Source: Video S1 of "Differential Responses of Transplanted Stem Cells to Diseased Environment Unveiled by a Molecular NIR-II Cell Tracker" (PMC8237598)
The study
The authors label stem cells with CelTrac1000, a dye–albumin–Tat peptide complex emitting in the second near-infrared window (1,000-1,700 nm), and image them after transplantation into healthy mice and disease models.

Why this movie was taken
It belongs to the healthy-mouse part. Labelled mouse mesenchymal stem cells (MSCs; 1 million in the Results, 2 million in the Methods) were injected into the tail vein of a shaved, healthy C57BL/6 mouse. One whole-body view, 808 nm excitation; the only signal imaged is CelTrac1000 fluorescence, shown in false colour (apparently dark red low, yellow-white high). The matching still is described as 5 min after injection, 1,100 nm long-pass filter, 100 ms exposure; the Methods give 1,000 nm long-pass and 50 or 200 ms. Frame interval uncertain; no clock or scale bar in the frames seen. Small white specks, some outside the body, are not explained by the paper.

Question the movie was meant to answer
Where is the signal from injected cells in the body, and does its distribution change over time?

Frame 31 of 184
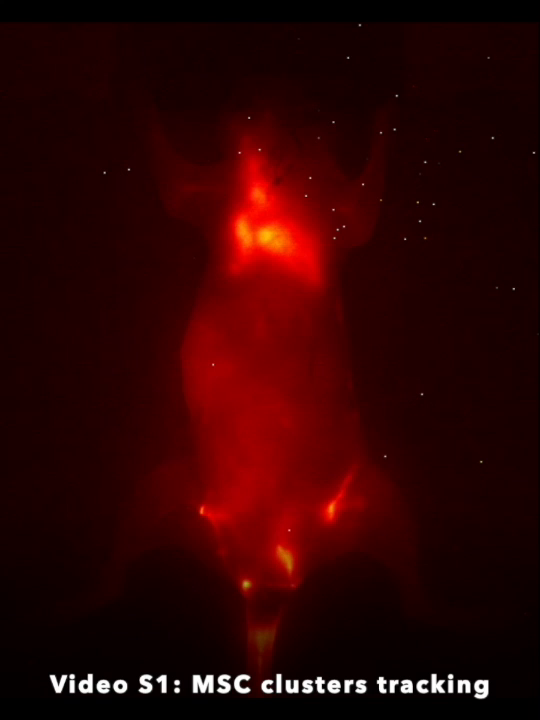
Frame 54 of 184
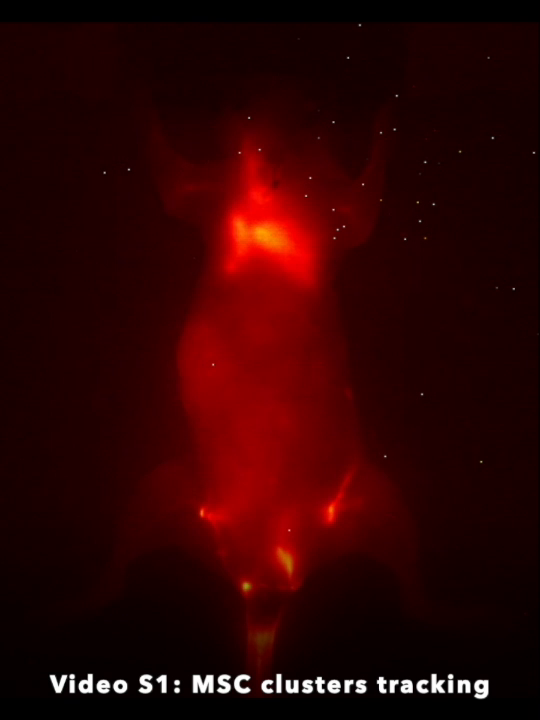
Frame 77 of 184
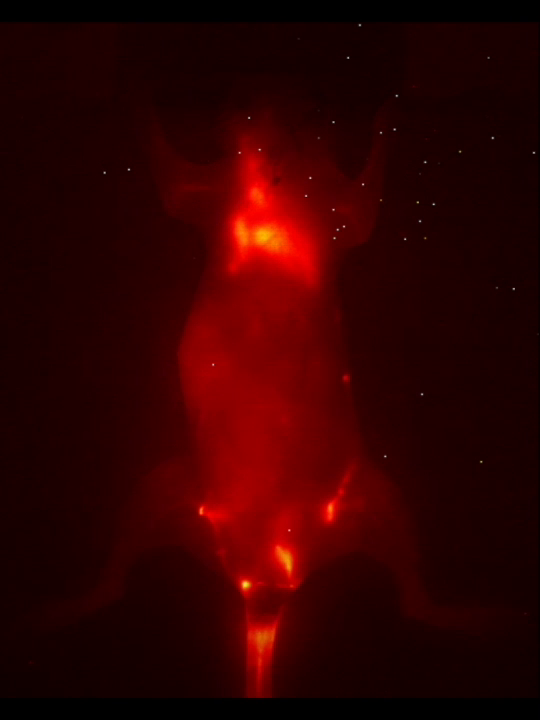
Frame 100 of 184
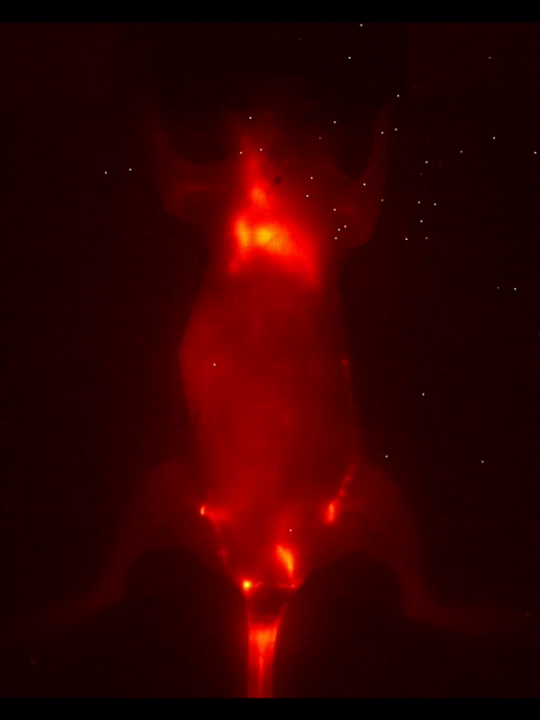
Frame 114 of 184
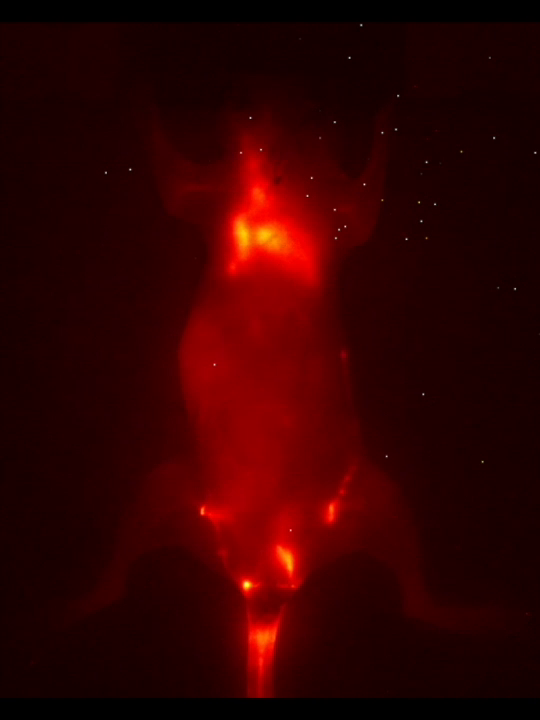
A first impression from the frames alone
Compact label packets travel headward along one flank, by a route that may be lymphatic rather than the injected vein. Seen: a spot ahead of the groin streak moves steadily toward the forelimb while the groin focus stays almost fixed, and a fainter spot ahead of it moves about one and a half times as fast. The displacement survives the breath near frame 104, so it is not body motion. Established: blood from the tail vein drains through pelvic veins to the caudal vena cava, so a superficial groin-to-axilla path is not the expected main route. In mice a contractile lymphatic runs there (PMC4785392), with a superficial epigastric vein close by (PMC3565997). Inference: label leaked at the tail injection site may be draining as lymph, so the title's 'MSC clusters' could be leaked cells, debris or free dye-protein complex rather than cells in blood. Sluggish venous flow is not excluded.

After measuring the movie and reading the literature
Flank "stem-cell clusters" may be lymph, not blood
In one mouse given labelled stem cells through the tail vein, two glowing packets creep from groin towards armpit and the brighter one slows; the paper calls such spots cell clusters in blood vessels, but the route fits drainage through the flank lymph vessel somewhat better, and nothing in the movie can prove which vessel it is.

What cannot be settled comes first. Whether the flank channel is lymph or vein needs a blood tracer, a lymph tracer, histology and a leak control. The paper has none that I found, and the movie cannot replace them.

What is seen is solid but small: one mouse, one movie, two packets. After tail-vein injection of labelled stem cells, 2 of 2 tracked packets move from groin towards forelimb. The bright one covers 86 pixels while the groin focus shifts a net 2.6; after frame 48 all 16 of its steps are headward. It slows from 1.08 to 0.55 pixels per frame. The faint one runs about 1.6 times as fast, but its track had to be seeded from the kymograph, and unseeded searches jumped to the bright packet. A third packet was not established. Strips beside the path show no such line.

After the mouse is turned, a bead string on this flank drifts only 0.14-0.20 pixels per frame and nearly halts. I first took this as body drift. A check went against that: the groin focus moves the other way and one bead slowly draws apart. Handling may have stopped the flow.

I favour lymph, at about 60%. The tail and both groins are bright, and a beaded line joins tail base to one groin. A one-way lymphatic from inguinal to axillary node lies under this skin, with propulsion measured by others after tail-base dye (PMC5897414). It contracts about 6.5 times a minute (PMC4785392), but this clip is shorter than a cycle, so pumping is not shown. Leakage at the tail is common in rats (PMC4635168). A slow vein stays at about 30%: the superficial epigastric vein is some 200 micrometres away (PMC3565997). The inferred 2-5 mm/s rests on assumed playback and scale and decides nothing.

Against generality, Video S2 has no flank packets although moving abdominal clusters are found there, and Figures 4a and 5a show no visible groin or flank focus, with dim displays and tails mostly out of view. This fits an occasional leak, and equally something peculiar to one animal.

The source paper shows a flank bead string in Figure 3a as 'MSC cluster' and assigns the traffic to blood vessels; no passage on lymph was found. The anatomy is known. What remains is a caution about one exhibit: the vessel was not identified, and whether the packets hold cells is unknown.

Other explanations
Slow flow in the superficial epigastric/thoracoepigastric vein, about 30%. For: label was given into a vein; this vein lies about 200 um from the lymphatic (PMC3565997) and cannot be separated here; millimetres per second would suit a small vein. Against: tail veins drain mainly to the caudal vena cava (established); only a few discrete packets are seen, and they later nearly stop. Not excluded.
Cell clusters rolling or sticking in a blood vessel, nearest to the paper's reading, about 8%. For: unequal speeds and near-still beads. Against: 16 of 16 headward steps of the bright packet after frame 48, with no pause.
Body motion, display change or surface contamination, about 2%. Against: null strips, groin control and brief returning breaths.

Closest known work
Nearest, opened: PMC5897414: inguinal-to-axillary lymphatic under the abdominal skin, one-way, unbranched; cites Kwon 2011 and Robinson 2013 (not openable) for propulsion after tail-base dye. Same route; differs in using a deliberate lymph tracer.
PMC4785392 (opened): contractile flank lymphatic, about 6.5/min; tracer infused into the node after surgery.
PMC3565997 (opened): lymphatic about 200 um from the superficial epigastric vein; tumour cells placed in the node reach the axillary node.
PMC4635168 (opened): frequent tail-vein extravasation in rats; lymph clearance considered negligible there.
PMC3673341 (not opened, abstract only).
What is left as new: only the possibility that a nominally intravenous stem-cell label appears in this channel and is described as cell traffic in blood. I found no paper saying so in ten searches.

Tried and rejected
Automatic and unseeded tracking of the leading spot locked onto the bright packet; a seeded track was used. A third packet was sought and not established. My earlier statement that the bead string only shares body drift was tested and withdrawn: the groin focus moves the other way and bead spacing changes slightly. Body motion and breathing rejected for frames 6-116. S2 abdominal clusters rejected as a repeat: different route, at least one moving tailward. Speed rejected as a lymph-versus-vein test, because clock and scale are uncertain. Searches for an openable mouse packet velocity failed.

